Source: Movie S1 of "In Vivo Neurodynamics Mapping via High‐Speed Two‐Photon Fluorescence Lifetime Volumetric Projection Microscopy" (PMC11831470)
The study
The authors build a fast two-photon fluorescence lifetime microscope that uses an elongated Bessel focus to project a volume into one image, add a deep learning network to clean up the images, and test it in cultured cells, zebrafish and mouse brain.

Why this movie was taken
It is the cultured-cell calcium test. HL-1 mouse cardiomyocytes are loaded with the calcium indicator Oregon Green BAPTA-1 (820 nm excitation, 40× objective, about 15 µm depth of field). Histamine (10 nM) is added at t = 2 s. Colour shows fluorescence lifetime, which for this dye generally lengthens as calcium rises. Left, Input: raw lifetime, blue to red 1.5-4 ns. Right, Output: the same field after the network, 1-3.5 ns, so colours do not match directly between panels. Sampling 1 Hz; printed clock (min:s) 00:00 to 01:30. Coloured arrows are author annotations. Scale bar 25 µm.

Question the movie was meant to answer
Does intracellular calcium, read by lifetime, change in these cells during histamine exposure, and if so when and in which cells?

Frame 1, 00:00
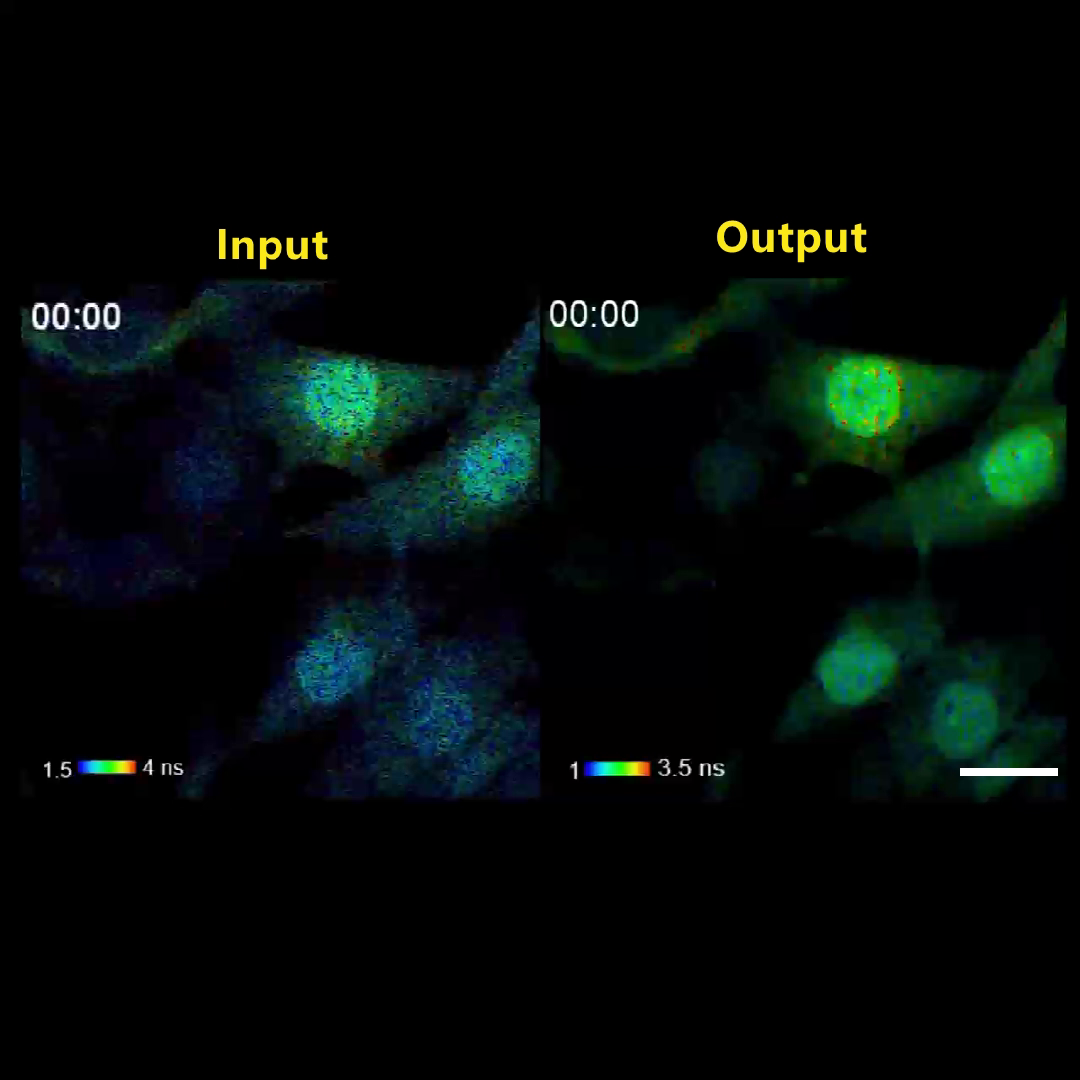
These HL-1 cells are a mouse atrial cardiomyocyte line that can fire spontaneously. At rest, pumps and exchangers keep cytosolic calcium near 100 nM, against far higher levels outside and in the sarcoplasmic reticulum. In other cells, histamine acts through H1 receptors, Gq and phospholipase C to make IP3, which opens store channels; in human heart, H2 receptors raise cAMP and strengthen calcium cycling. Neither route can be assumed here: wild-type mouse atria generally show no contractile response to histamine (PMC8144513, PMC12125156), and 10 nM is a low dose. Oregon Green BAPTA-1 gives the readout, since calcium-bound dye has a longer lifetime than free dye, largely independent of how much dye a cell holds and most sensitive below about 300 nM (PMC8436763).

Histamine arrives in two seconds, so this is baseline. The cells are spread and spindle-shaped, and a thin process bridges the right-hand cell and the lower pair. Nuclei outshine the cytoplasm, probably because dye collects there and the cell is thickest there, so brightness alone does not mean high nuclear calcium. Raw nuclear lifetime already differs between cells: about 2.4 ns in the upper central cell, 2.2 in its right-hand neighbour, 2.0 in the lower pair and 1.8 in the faint left-hand cell. Resting calcium may therefore vary, or the upper cell may be caught in spontaneous activity, though dye environment could also contribute. The faint cell probably took up little dye, making its value least certain.

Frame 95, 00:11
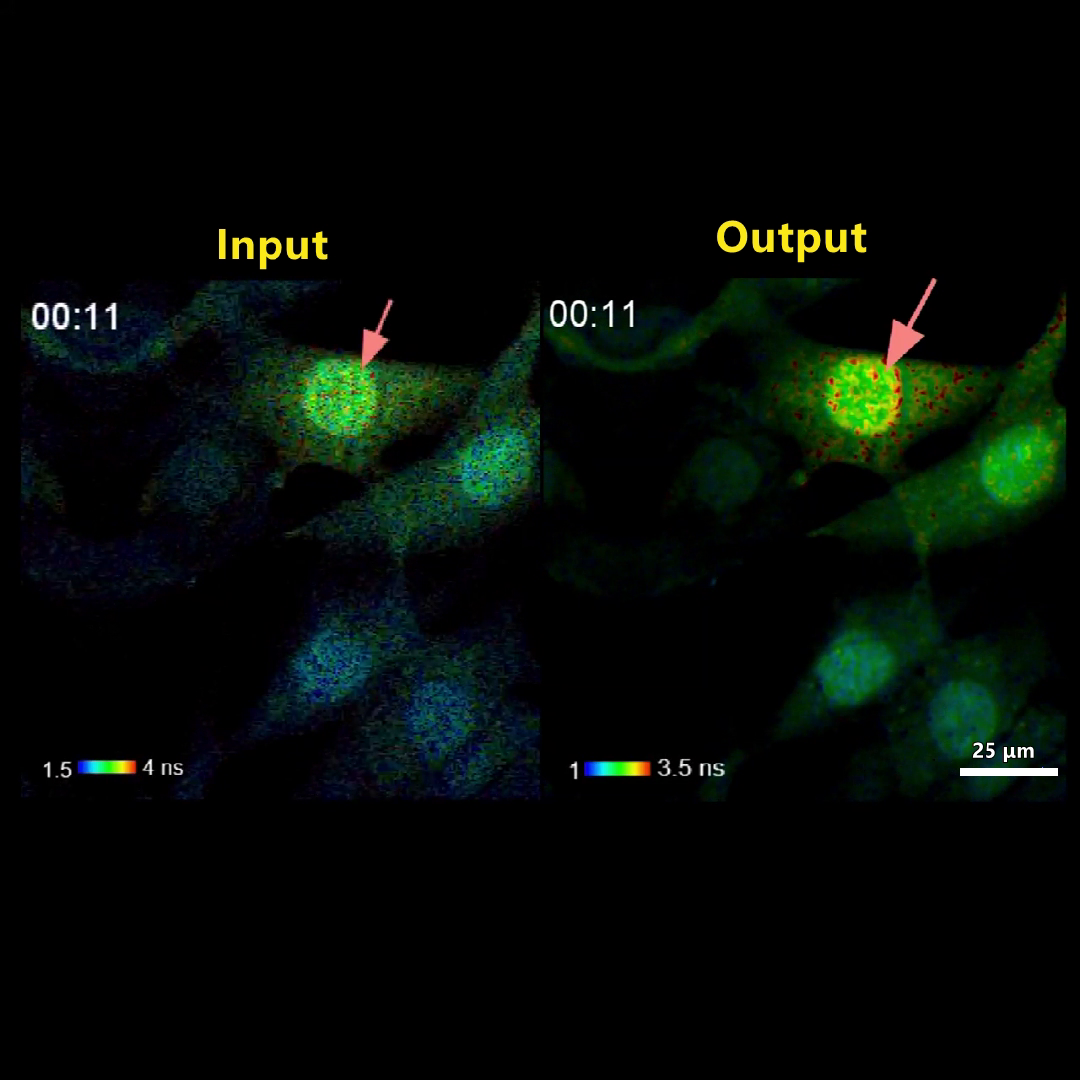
The upper central cell raises its calcium fast and leads the field. Its raw nuclear lifetime climbs from about 2.4 ns to 2.8 by 8 s, then flattens near 2.85, with the processed data in step. The climb is already just detectable in the sample at 2 s, when histamine is added, so spontaneous activity remains possible. The nuclear centre and edge lengthen together, while the tapering arm lags by two or three seconds and levels off by 11 s; the cytoplasm just below the nucleus started longest and gains less. That order fits release from stores around the nucleus, probably through IP3 receptors, with calcium then spreading into the arm, but entry through channels could also contribute. A climb lasting seconds is unlike a single beat: spontaneous calcium transients in HL-1 clones relax in about half a second (PMC3938655).

The right-hand neighbour also gains calcium, more slowly and from the first seconds: its nucleus goes from about 2.25 to 2.45 ns, and its cytoplasm rises similarly, fastest around 5 to 7 s. The faint left-hand cell creeps from about 1.8 to 2.0 ns. The lower pair stays near baseline. Such unevenness could reflect receptor number, IP3 production or store filling.

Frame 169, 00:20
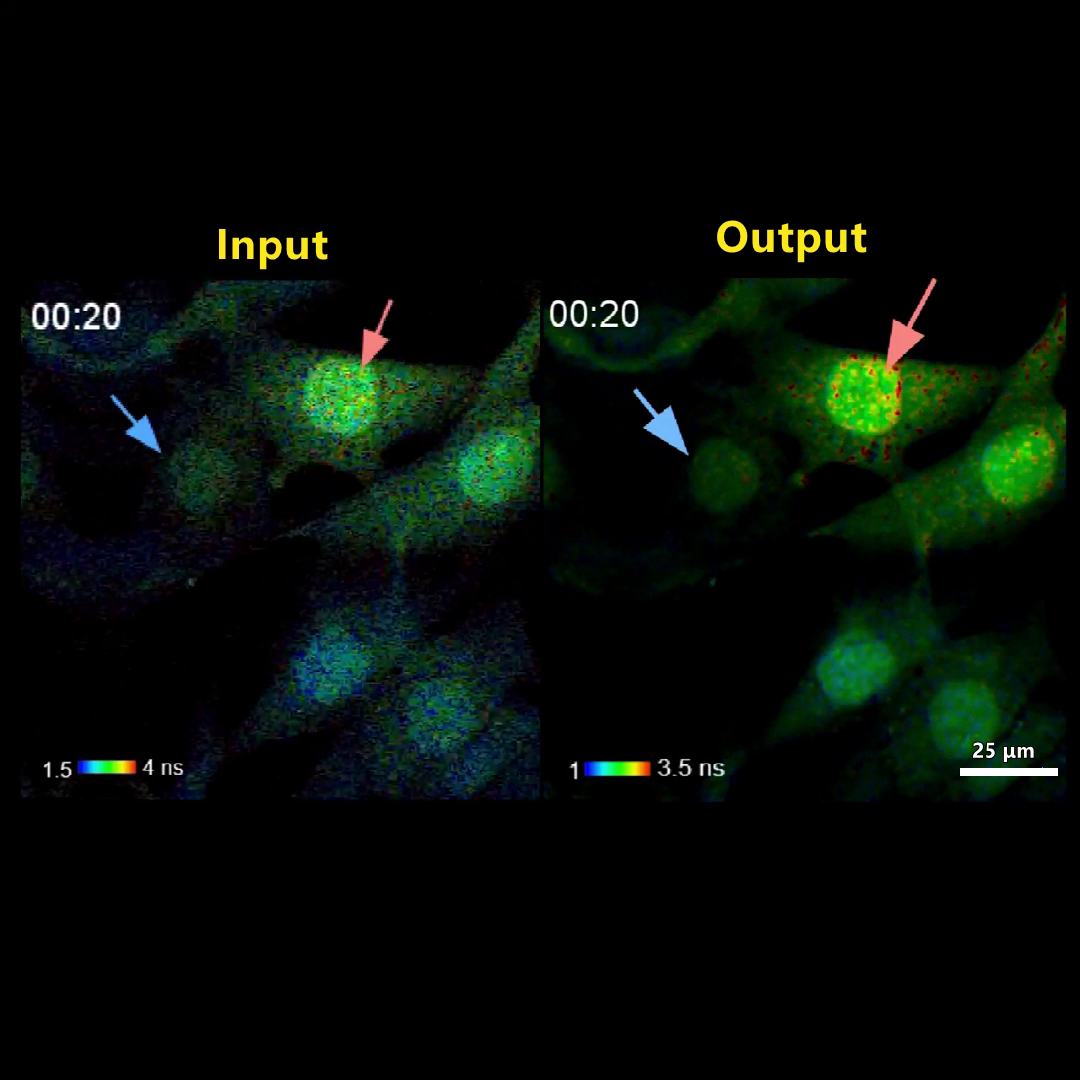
A sudden calcium rise now breaks out in the faint left-hand cell while the upper central cell passes its peak. The left-hand nucleus had crept to about 2.05 ns and paused there; from 18 s it jumps to about 2.65 ns by 20 s, and its raw brightness rises by roughly half, as expected when calcium binds this dye. A dim patch at the left margin, some 45 µm away, jumps within about a second of it. A slow foot followed by an abrupt rise is what regenerative release would give once IP3 and calcium cross a threshold at IP3 or ryanodine receptors. The near-simultaneous partner suggests coupling, or two parts of one thin cell.

The upper cell holds about 2.85 ns to 16 s, then slips to about 2.76 by 20 s in both panels, so removal has probably begun to outpace release or entry. This high-affinity dye compresses changes at high calcium, so the true fall could be larger.

The right-hand neighbour rises steadily to about 2.6 ns in its nucleus. In the lower pair, the right member has clearly begun to gain, from 2.0 to 2.2 ns, and the left member follows more weakly. In clonal HeLa cells too, latency to histamine varies from cell to cell (PMC3903530), so this staggering need not mean spread between cells.

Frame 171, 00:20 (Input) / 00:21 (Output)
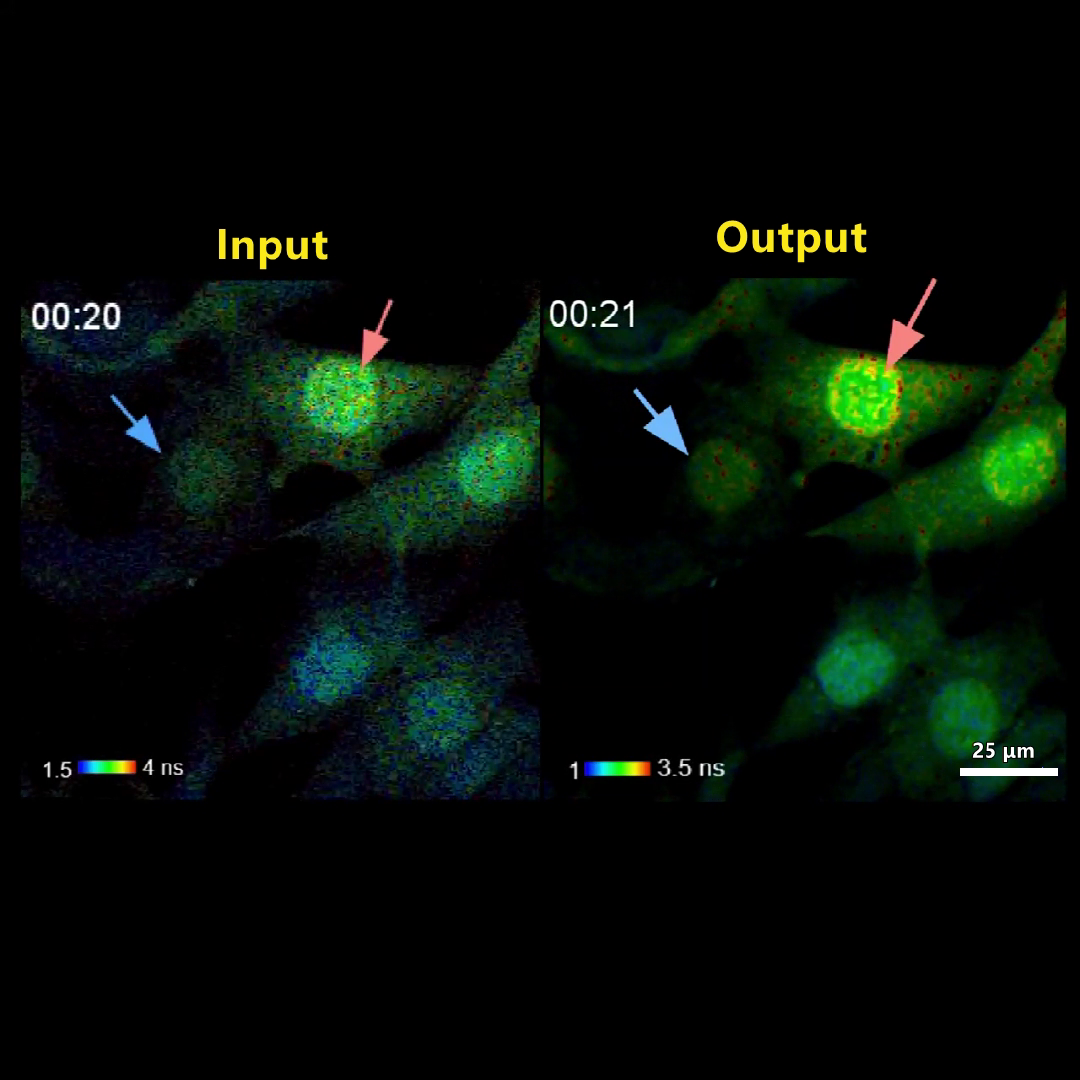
The faint left-hand cell is in the middle of its fast calcium rise, while the other cells hold. Only the network output has advanced by a second, but within it the left-hand nucleus lengthens from about 2.4 to 2.5 ns, continuing the ascent that both panels have shown since 18 s, so this is more than noise. The dim patch at the left margin rises with it again. Release, probably made self-reinforcing as calcium sensitises its own release channels, still exceeds removal in both places.

The upper cell drifts marginally down, in keeping with its slip since 16 s. Specks and longer-lifetime patches rearrange within its nucleus and around the edge; fixed release sites would be expected to persist in place, so this reshuffling favours noise, although brief local release cannot be excluded at 1 Hz. The right-hand neighbour keeps its raised level. The lower pair changes no more than its usual flicker, remaining at shorter lifetime than the other three cells.

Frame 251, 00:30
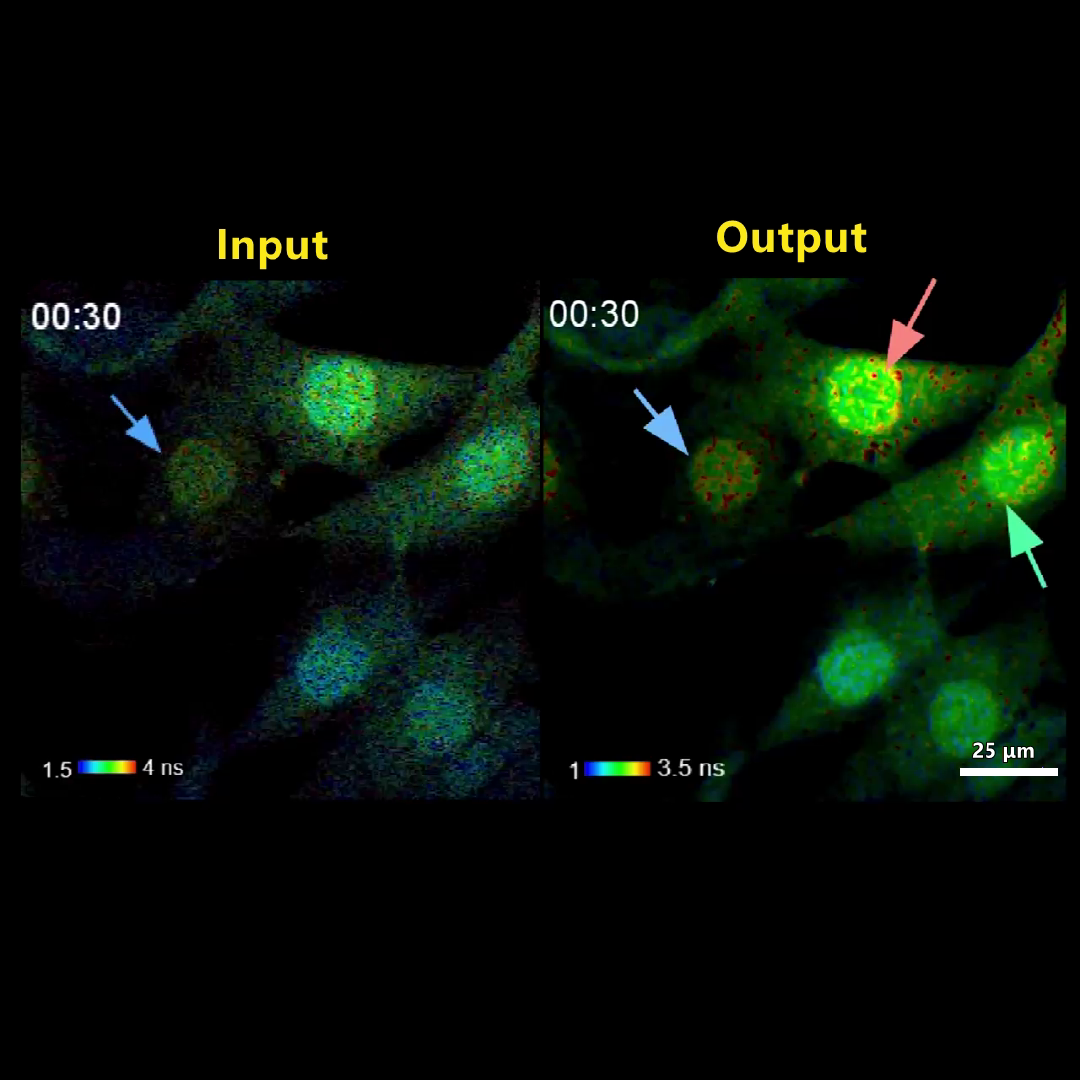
The faint left-hand cell reaches its calcium peak. Its raw nuclear lifetime climbs to about 3.05 ns by 24 to 25 s, the longest of any cell, and stays close to 3.0 to 30 s; the processed value follows the same course. Starting from the shortest lifetime, it has made the largest gain, about 1.2 ns. The patch at the left margin rises and peaks with it. Two dim regions moving this closely together suggest shared IP3 or calcium through gap junctions, or one very thin cell spanning both; HL-1 cells are in general well coupled (PMC3938655).

The upper cell continues a gentle fall, from about 2.75 to 2.7 ns, and both panels agree. SERCA and sodium–calcium exchange are probably outpacing release after its early peak.

The right-hand neighbour keeps its raised calcium and hardly changes. The lower pair is gaining slowly: the right member goes from about 2.2 to 2.35 ns, the left only from about 2.15 to 2.2. Their smooth, shallow climb contrasts with the abrupt rise in the left-hand cell and suggests a weak imbalance between release or entry and removal, without the self-amplifying burst.

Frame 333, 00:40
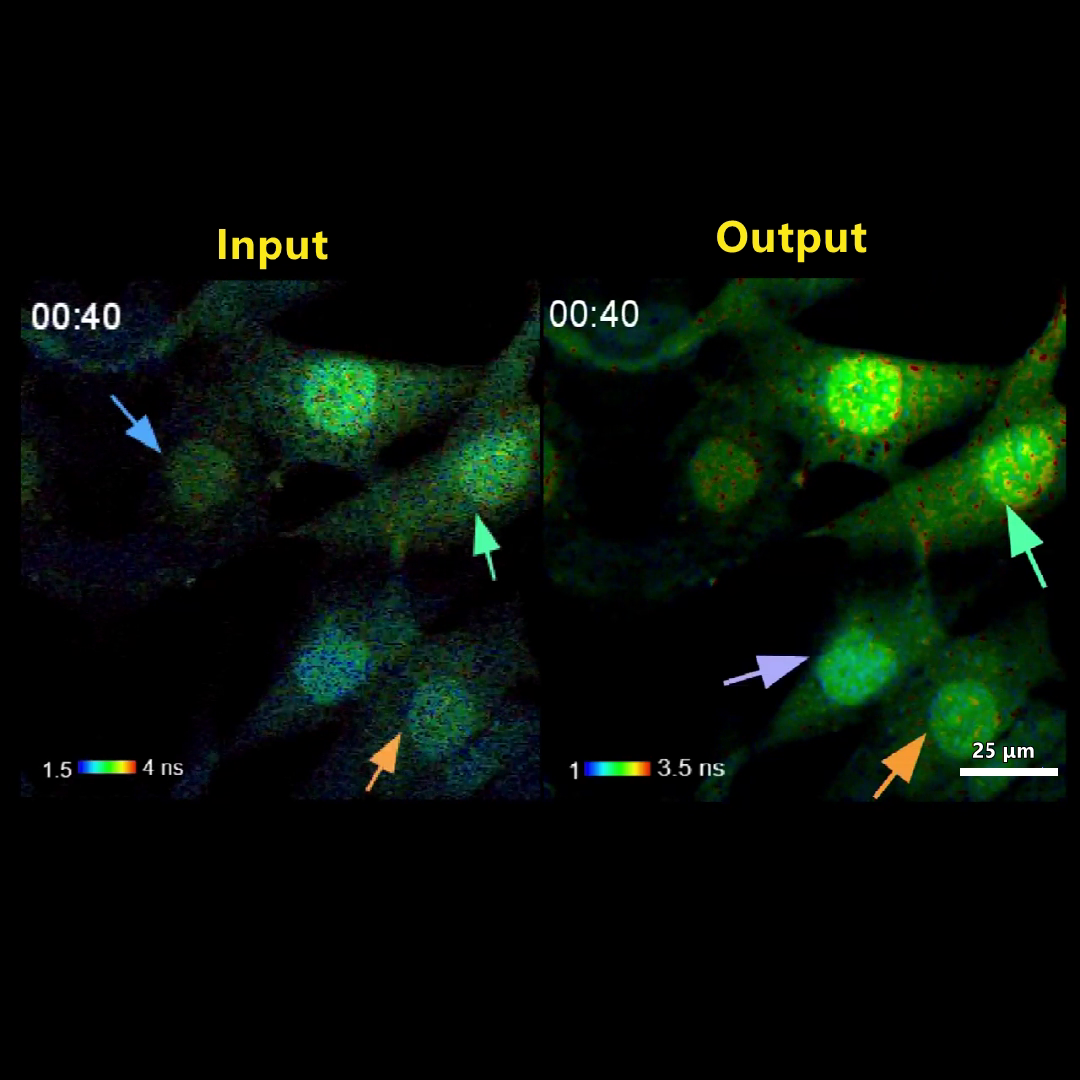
The faint left-hand cell has started to clear its calcium while the lower pair continues to gain. From about 31 s the left-hand nuclear lifetime declines, from 3.0 to about 2.77 ns by 40 s in raw and processed data, and the left-margin patch declines with it. SERCA and sodium–calcium exchange are the likely removers. A fall this gradual, after a rise that took only about six seconds, suggests that some release or entry persists beneath the removal.

The upper cell finishes its own modest fall, settling by about 33 s near 2.66 ns. It has lost a little under half its gain and now holds above its start, perhaps on store-operated or other entry.

The right-hand neighbour gains only slightly, from about 2.62 to 2.67 ns; most of its rise came earlier. In the lower pair, the right member reaches about 2.4 ns and the left about 2.24, both still drifting smoothly upward. Lifetime along the bridging process drops sharply where it narrows, from about 2.6 ns on the right-hand cell's side to near 2.0–2.2 on the pair's side. That step, with no travelling front, gives no sign that calcium crosses there, though IP3 would be invisible.

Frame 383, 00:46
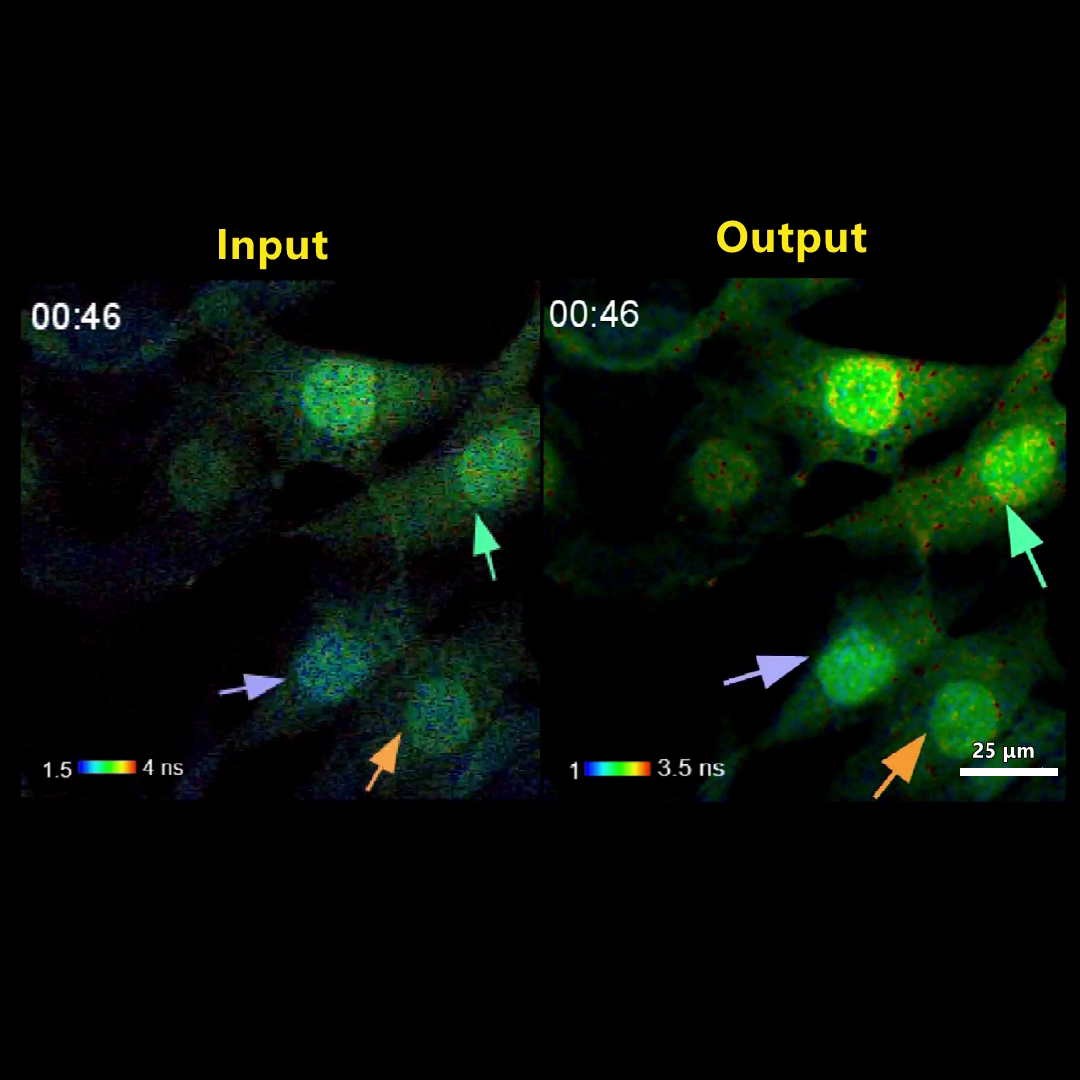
The cells are in holding or recovery, and no new cell begins a rise in these six seconds. The upper cell stays at its lower plateau near 2.65 ns, and the right-hand neighbour keeps the calcium it gained, near 2.65 ns. Release or entry is probably balancing removal in both, though IP3 was not measured and this dye responds weakly at high calcium.

The faint left-hand nucleus goes on clearing, from about 2.77 to 2.62 ns in raw data and in step in the processed data, and the left-margin patch follows. Both are still well above their start. The shared decline again points to coupling or to a single thin cell.

In the lower pair, the right member is steady near 2.4 ns, while the left member edges up by less than 0.1 ns, in line with its slow climb so far. The upper end of the bridging process remains as long in lifetime as the right-hand cell's cytoplasm, and the drop across its narrow part persists. Nothing advances across it, so calcium passage there is still unsupported.

